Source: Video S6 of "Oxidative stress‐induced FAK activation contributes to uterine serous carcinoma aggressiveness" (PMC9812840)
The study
The authors compare tyrosine kinase activity in two types of endometrial cancer, then use cultured cells, spheroids and mouse xenografts to study focal adhesion kinase (FAK) and reactive oxygen species.

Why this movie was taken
It is a representative film from the single-cell tracking experiments. ARK-1 cells, a human uterine serous carcinoma line, were seeded sparsely in a 96-well plate, left to attach for 24 h, then given 100 µM hydrogen peroxide (H2O2), an oxidant. Other films show untreated cells and a 50 µM dose. Single panel, greyscale, apparently transmitted light; no fluorescent marker is described for these films. 20× objective. The methods give one image every 20 min for 20 h; this file has 54 frames, so its exact span is unsure. No clock or scale bar is visible in the first and last frames. The file carries no label, so the treatment is taken from the caption alone.

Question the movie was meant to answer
How do individual ARK-1 cells behave and move over many hours in 100 µM H2O2?

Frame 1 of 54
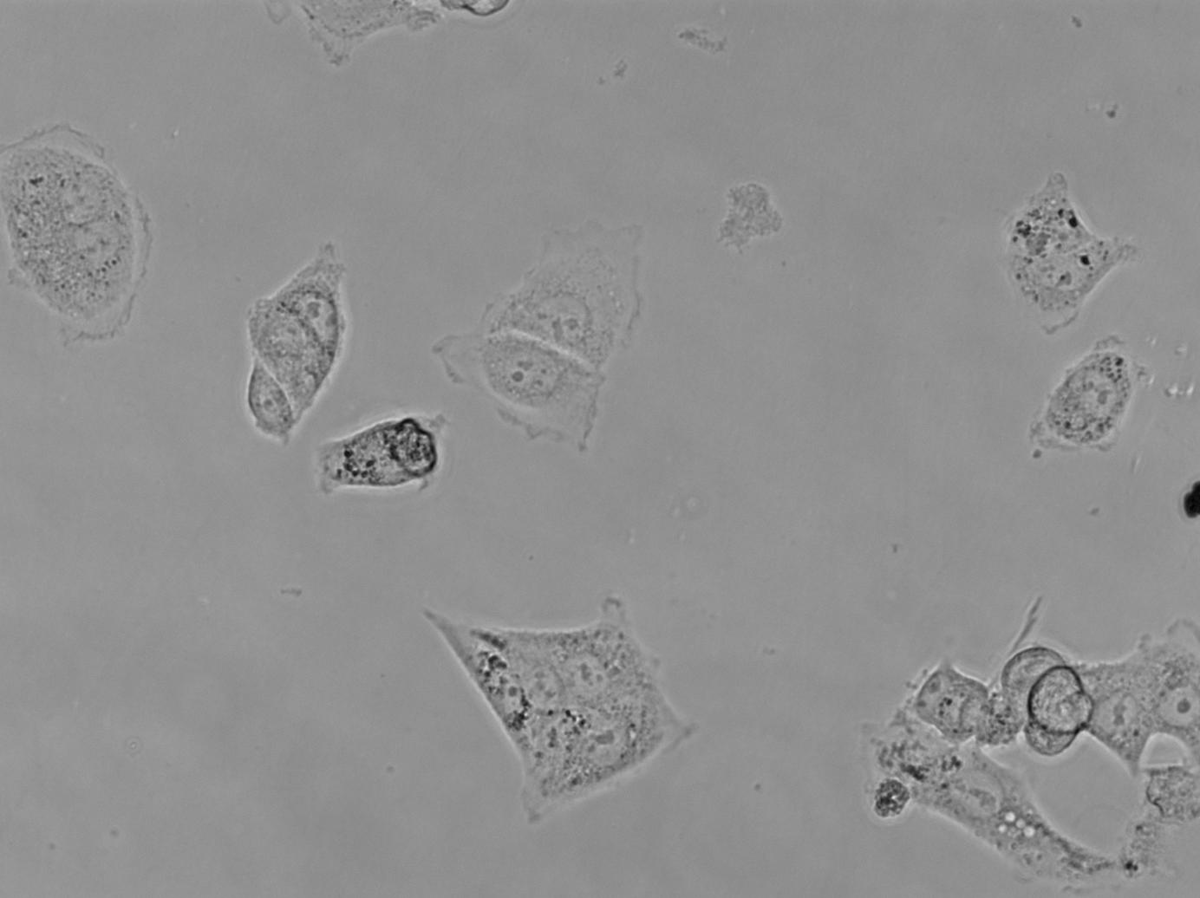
ARK-1 cells are epithelial-derived carcinoma cells that crawl by pushing out actin-driven lamellipodia, gripping the substrate through integrin-based focal adhesions and releasing those adhesions at the rear. FAK helps turn these adhesions over and passes on survival signals. H2O2 can feed into this system: in other cells it reversibly oxidizes the catalytic cysteine of tyrosine phosphatases, which favours tyrosine phosphorylation (PMC5587708), while larger loads damage DNA, membranes and mitochondria. Peroxiredoxins, glutathione peroxidases and catalase remove it, so a single dose probably fades during the recording. The film therefore tests whether cells at 100 µM keep moving, stall or die.

At the start most cells are attached and viable-looking, with flat bodies, clear nuclei and nucleoli, and thin, ragged margins that suggest protrusion, though one frame cannot show movement. Despite sparse seeding, many sit in pairs or small islands with close cell–cell borders, so neighbours may restrain their migration. The population is already uneven: several cells hold dark granules or vacuoles, one compact granular cell between the trio and the central pair carries a dense, lobed mass at one end, perhaps a corpse, and rounded cells sit on the crowded cluster, either in mitosis or poorly attached. An opaque, very dark body lies at the edge of the field. Without a pre-treatment frame, none of this can be credited to the peroxide.

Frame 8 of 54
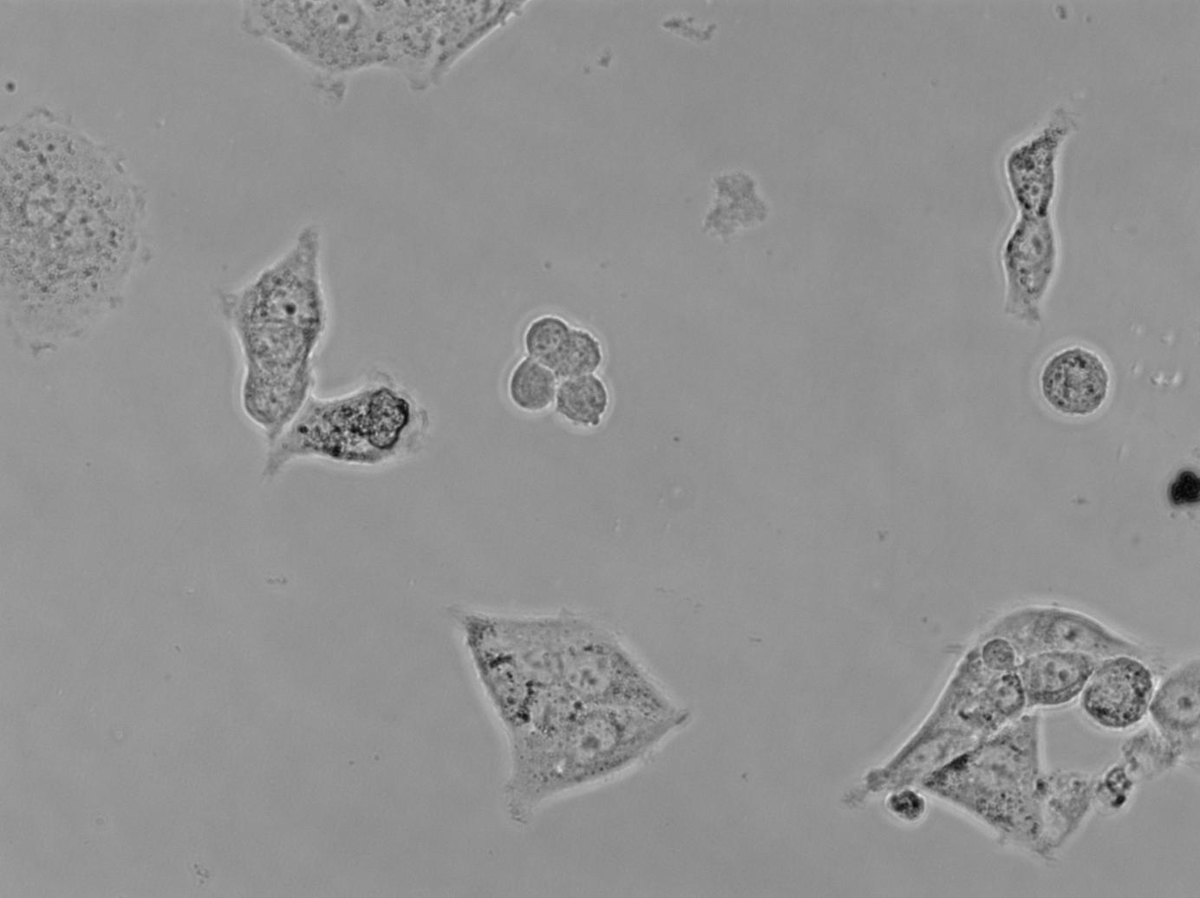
ARK-1 cells are still dividing under the stated 100 µM dose, so the oxidant has not imposed a general mitotic block. The central pair withdrew its lamellae, rounded into two smooth spheres, then split one after the other into four similar-sized cells, within about 40 min if images are 20 min apart. Their near-synchrony suggests they are sisters, probably already in late G2 and past the point where DNA damage readily stops entry. Even, smooth daughters argue against apoptotic fragmentation.

The lone cell on the right and one in the cluster have rounded too, probably entering mitosis. The cluster's earlier round cells have largely flattened and joined it, favouring recent division over poor attachment. The granular cell beside the trio briefly rounded up with its dense, lobed mass hanging outside it, so the mass is a separate body, probably a corpse, and not a condensing cell. The living cell then re-spread against the trio, so it can still adhere. Above the lone cell, what looked like one cell is now two, pulling apart along a narrow junction. The four-sided island barely moved, so motility is uneven.

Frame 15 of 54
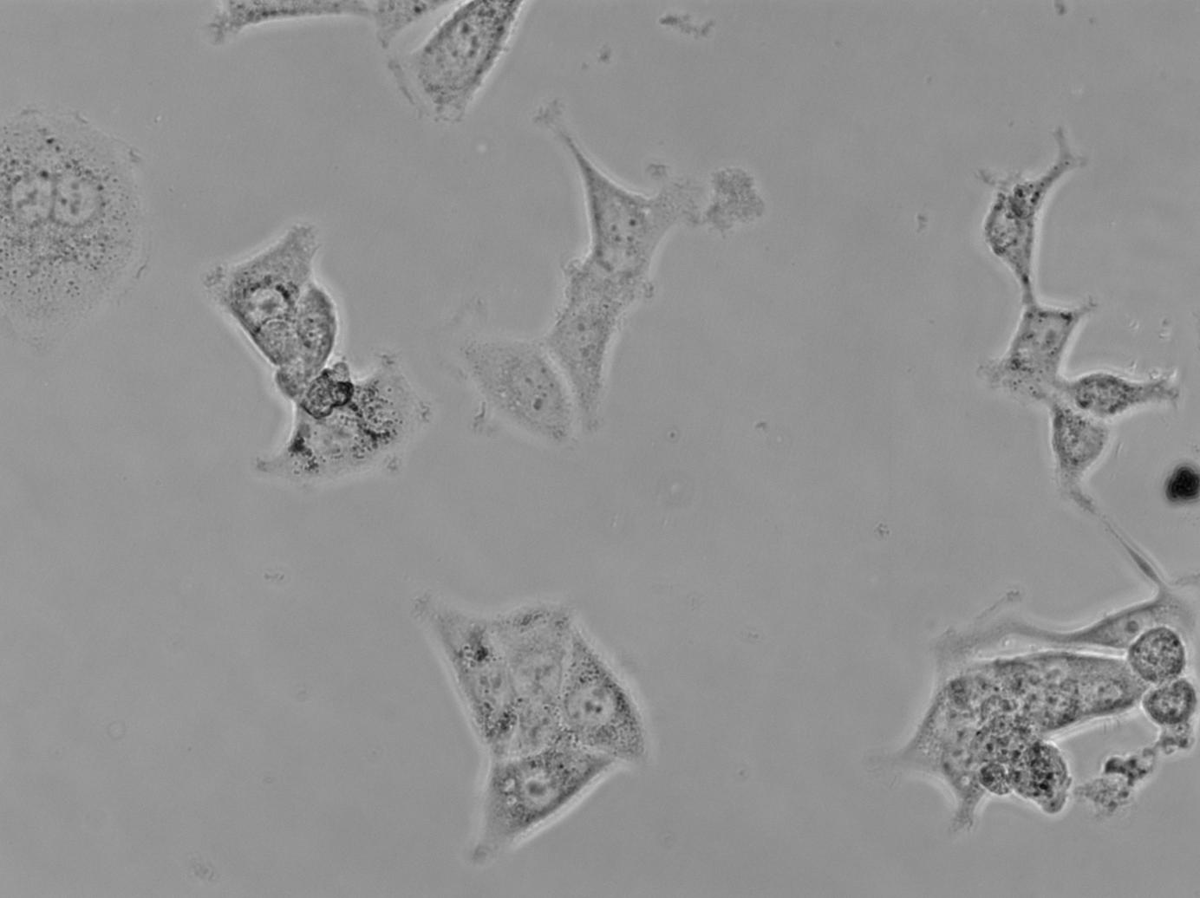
ARK-1 cells are completing division and returning to crawling, so at this stage the stated dose prevents neither cytokinesis nor the rebuilding of adhesions. The rounded lone cell and the rounded cell in the cluster each split in two, confirming mitosis. The lone cell's daughters pressed together before spreading apart; the cluster's daughters remain round, so re-adhesion is slower there. The central daughters flattened within a few frames and sent out long processes, probably through Rac-driven actin and new integrin adhesions. Only three bodies are clear, so one is hidden or two have merged after failed cytokinesis.

A cell with a single large nucleolus crawled out of the cluster, touched a lone-cell daughter, then turned away, drawing their link into a thin thread: adhesion outlasting retreat. The wide flat cell at the far left shows two nuclei and never rounded here, so it was probably binucleate already.

Damage may be selective: a granular cluster cell rounded, then became lumpy, either dying or dividing abnormally. The trio's granular neighbour spread broadly while the dense mass on it shifted toward the other trio cells, so living cells carry this probable corpse, outside or inside themselves.

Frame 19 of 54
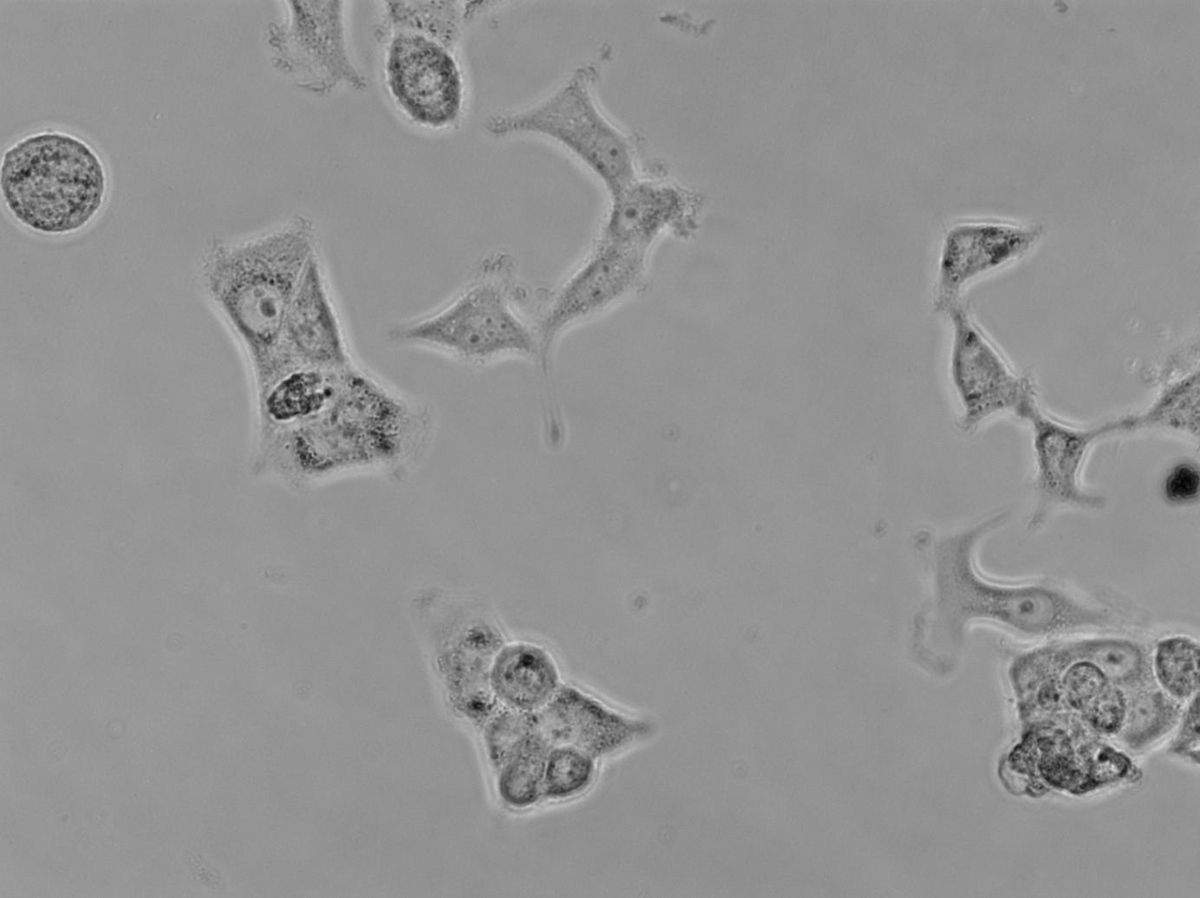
ARK-1 cells keep entering mitosis, which further weakens the idea that this dose blocks the cycle. In the four-sided island, the lower cell rounds within one image interval and has split two images later, as its neighbour rounds. Their withdrawn lamellae shrink the island. The far-left binucleate cell contracts from flat to spherical, probably as both nuclei enter mitosis together, which could yield a multipolar division, though detachment remains possible. The cell at the upper edge also rounds, but its nucleus and nucleoli stay visible, so this is contraction and not yet mitosis.

Between divisions, cells crawl vigorously. The cluster's leaver breaks its thread, swings a broad curved lamella around a bare gap and turns, while the lone-cell kin and neighbours stretch into a chain held by thin tethers. The central group now seems to show a fourth body, which weakens the failed-cytokinesis reading.

In the cluster, the lumpy mass becomes blebbed and dense, so death there is more likely. The dark mass beside the trio stays compact while its neighbours spread, favouring a corpse, possibly engulfed.

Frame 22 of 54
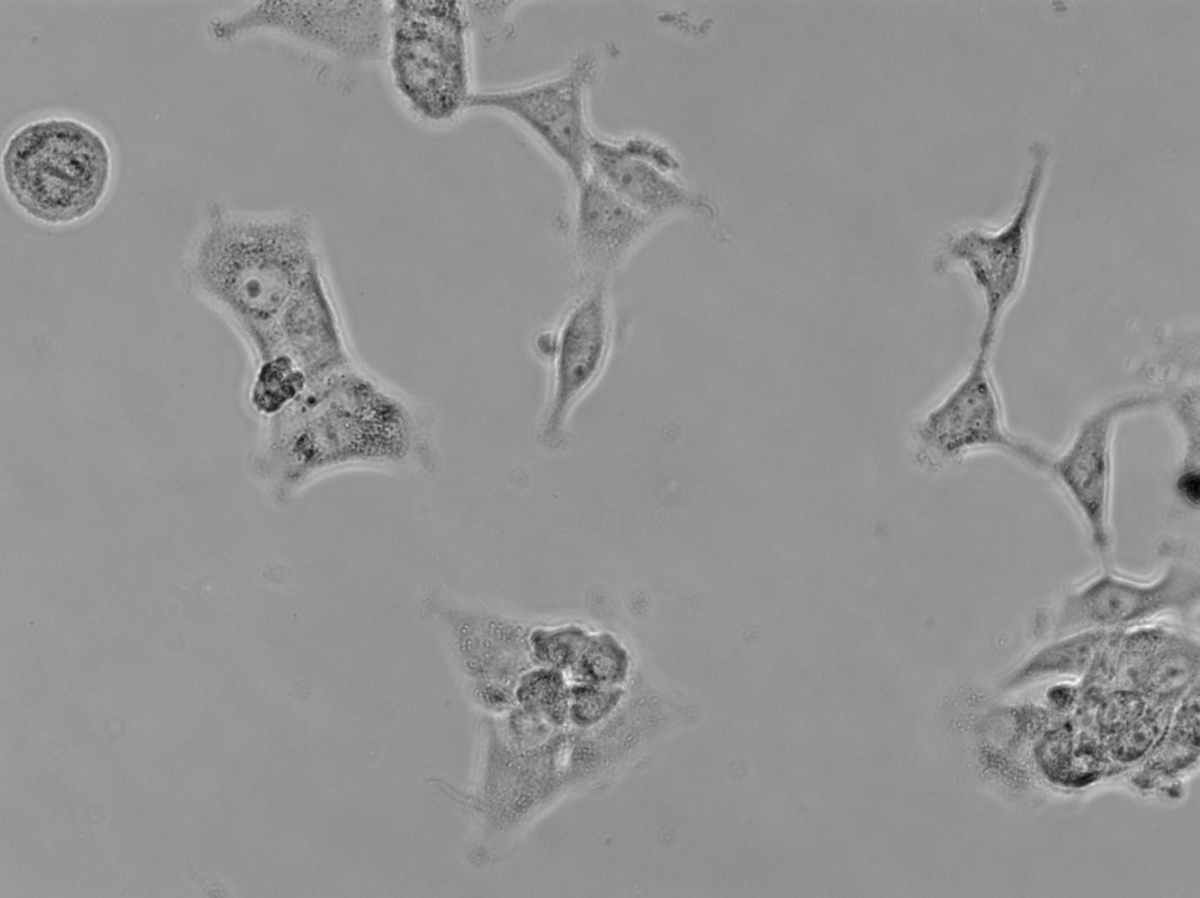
ARK-1 cells continue to divide and to rebuild their adhesions quickly. In the four-sided island, the lower cell's daughters flatten within about one image interval while another cell rounds. The two round cells then give way to a tight knot of about four lobed bodies, most likely two near-simultaneous divisions, though the uneven lobes leave abnormal division possible. The far-left binucleate cell shows bar-like bands, first roughly T-shaped and then one straight bar, probably its chromosomes gathering at metaphase, so it is in mitosis rather than detaching. It has not yet divided, and the band now looks less regular; a T-shaped plate would fit a spindle with more than two poles.

The cluster's lumpy mass smooths, then sends out a thin granular fringe like a lamella. Respreading weakens my death reading; delayed or abnormal mitotic exit fits better, although a small dense body remains.

The cluster's leaver reverses its lamella, touches the chain again and settles back against the cluster with that new tether drawn thin. Four central bodies are now clear, so failed cytokinesis can be dropped; one becomes a spindle-shaped crawler.

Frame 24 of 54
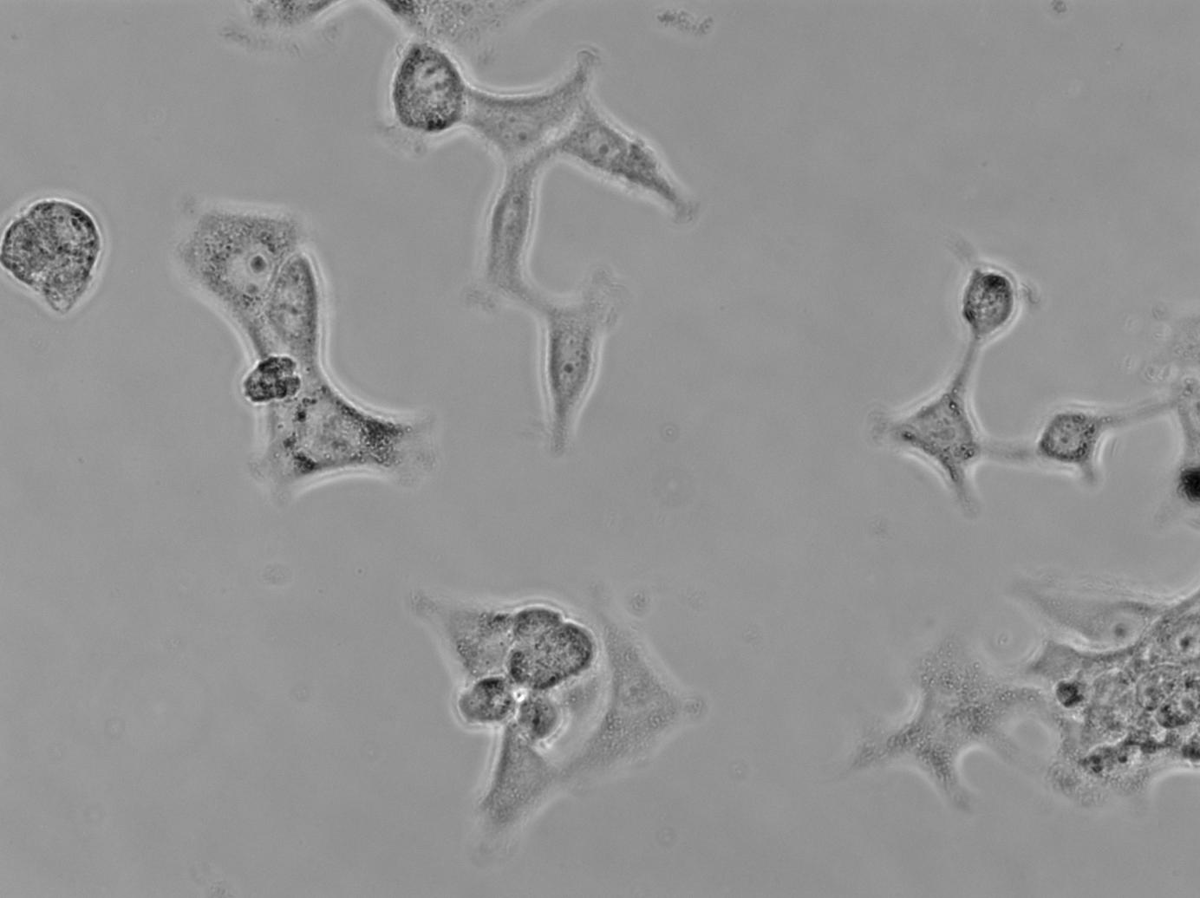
The far-left binucleate ARK-1 cell tries to divide but may be failing cytokinesis. Within one image interval its sphere furrows across the middle and bulges into extra lobes, suggesting unstable cortical tension or a multipolar spindle; by the next image the deep furrow is gone and one compact, pointed body remains. Furrow regression would leave it polyploid again, but overlapping daughters could look similar. Because it was binucleate beforehand, the peroxide need not be the cause.

In the four-sided island, the knot keeps rearranging into a large two-lobed body and two smaller ones, so unequal division gains support over two clean ones.

The cluster's fringe becomes a broad, many-pronged lamella reaching bare substrate, showing that active spreading and probably new adhesion continue there. The chain loses its tether to the cluster as its members retract and compact. Those cells divided recently, so contraction is likelier than mitosis. The central spindle cell meets a neighbour, linking its group into a branched chain.

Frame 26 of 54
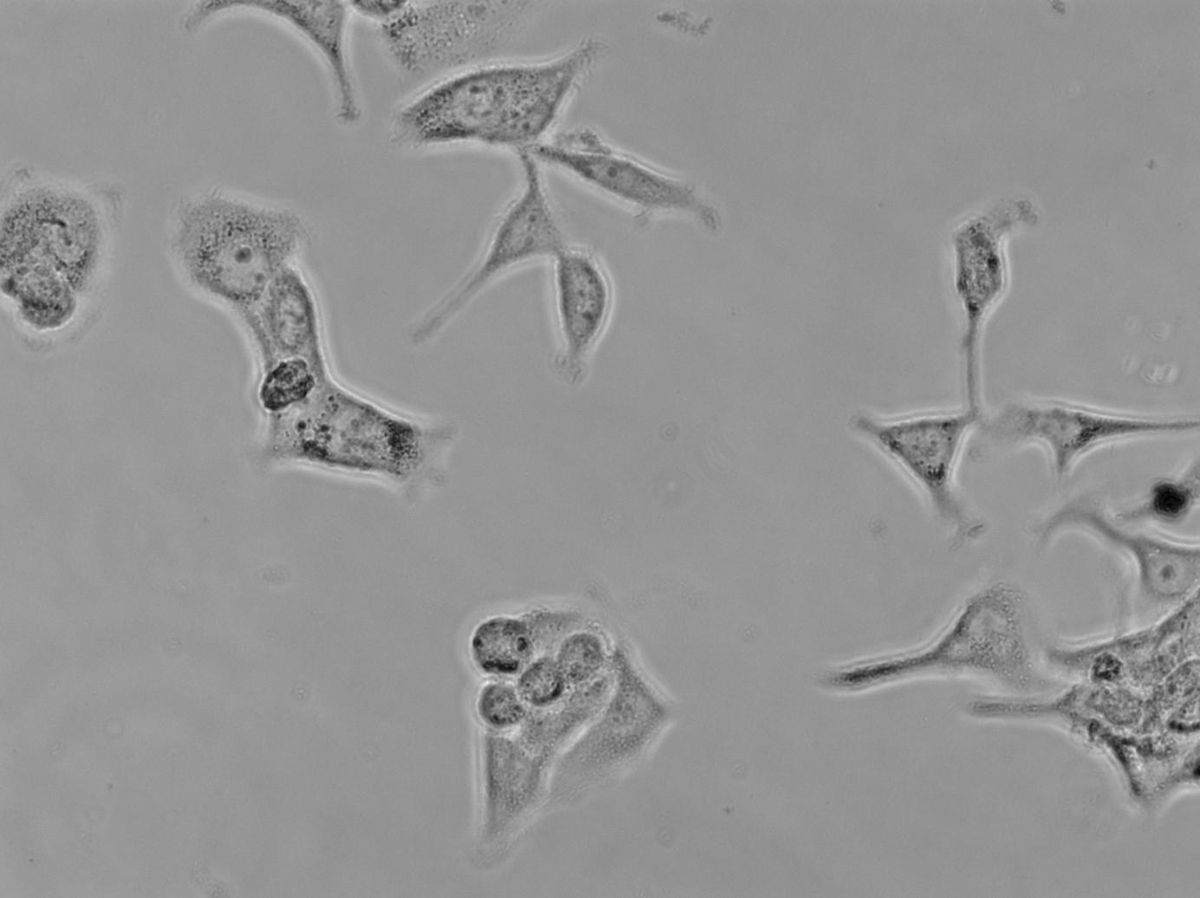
ARK-1 cells are still polarising and pulling away from one another. The cluster's many-pronged lamella collapses within two images into a compact body with one long, narrow process, barely touching the cluster. What I called the cluster's lamella is therefore better read as a whole cell, a second leaver, probably moving by local protrusion plus actomyosin contraction of the other prongs. The compacted chain cells re-elongate and rebuild lamellae, one breaking or nearly breaking its link, which confirms transient contraction over mitosis.

In the four-sided island the knot resolves into four distinct rounded bodies, shifting the balance back toward two divisions. The far-left cell's mitosis does look abnormal: a small lobe bulges out and stays while the larger part flattens, showing an irregular nuclear region. Unequal division is now likelier than complete furrow regression.

The rounded cell from the upper edge flattens without dividing and now overlaps the top of the central group. The very dark body, which had lain almost still at the edge of the field since the start, is now moving: a cell's thin process has caught it and draws it along, as cells can do with a loose particle or corpse.

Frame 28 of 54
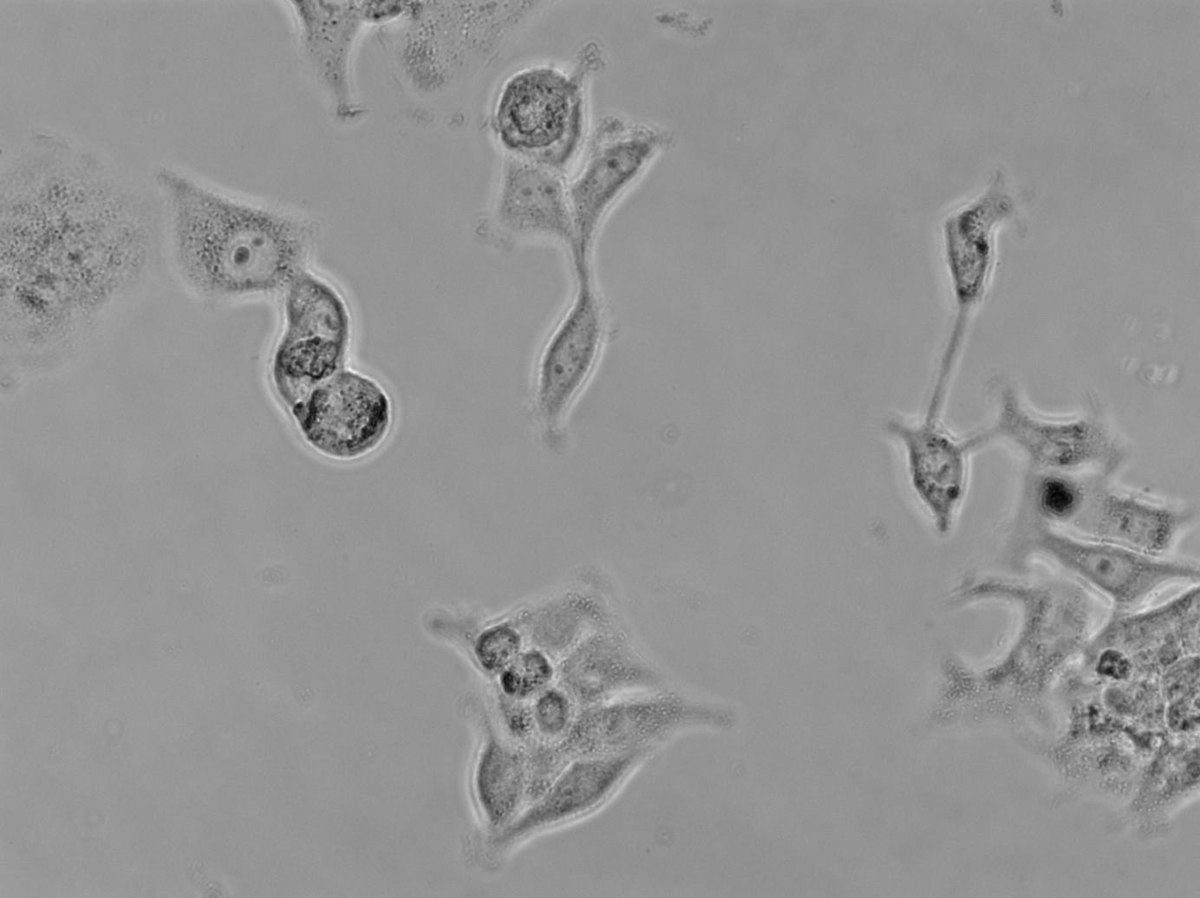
ARK-1 cells still round up quickly about halfway through the film, so adhesion release and cortical contraction still work under the stated dose. The broad cell atop the central group becomes a sphere within one image interval. The trio's granular lower cell does the same one image later, leaving the dark mass with its neighbour. Both are probably entering mitosis, though neither has divided and stress rounding remains possible.

The far-left cell spreads into one thin sheet and its small lobe vanishes as a distinct body, shifting my reading back toward failed cytokinesis, although overlapping daughters could be hidden. In the four-sided island, some round bodies flatten while others remain small and dense, perhaps slow daughters or fragments.

The second leaver retracts its long process, which was therefore probably a tail, and reverses toward the cluster with a crescent-shaped margin facing bare substrate. Nearby, the very dark body travels inward with an advancing cell, attached or engulfed, as the chain's contact re-forms.

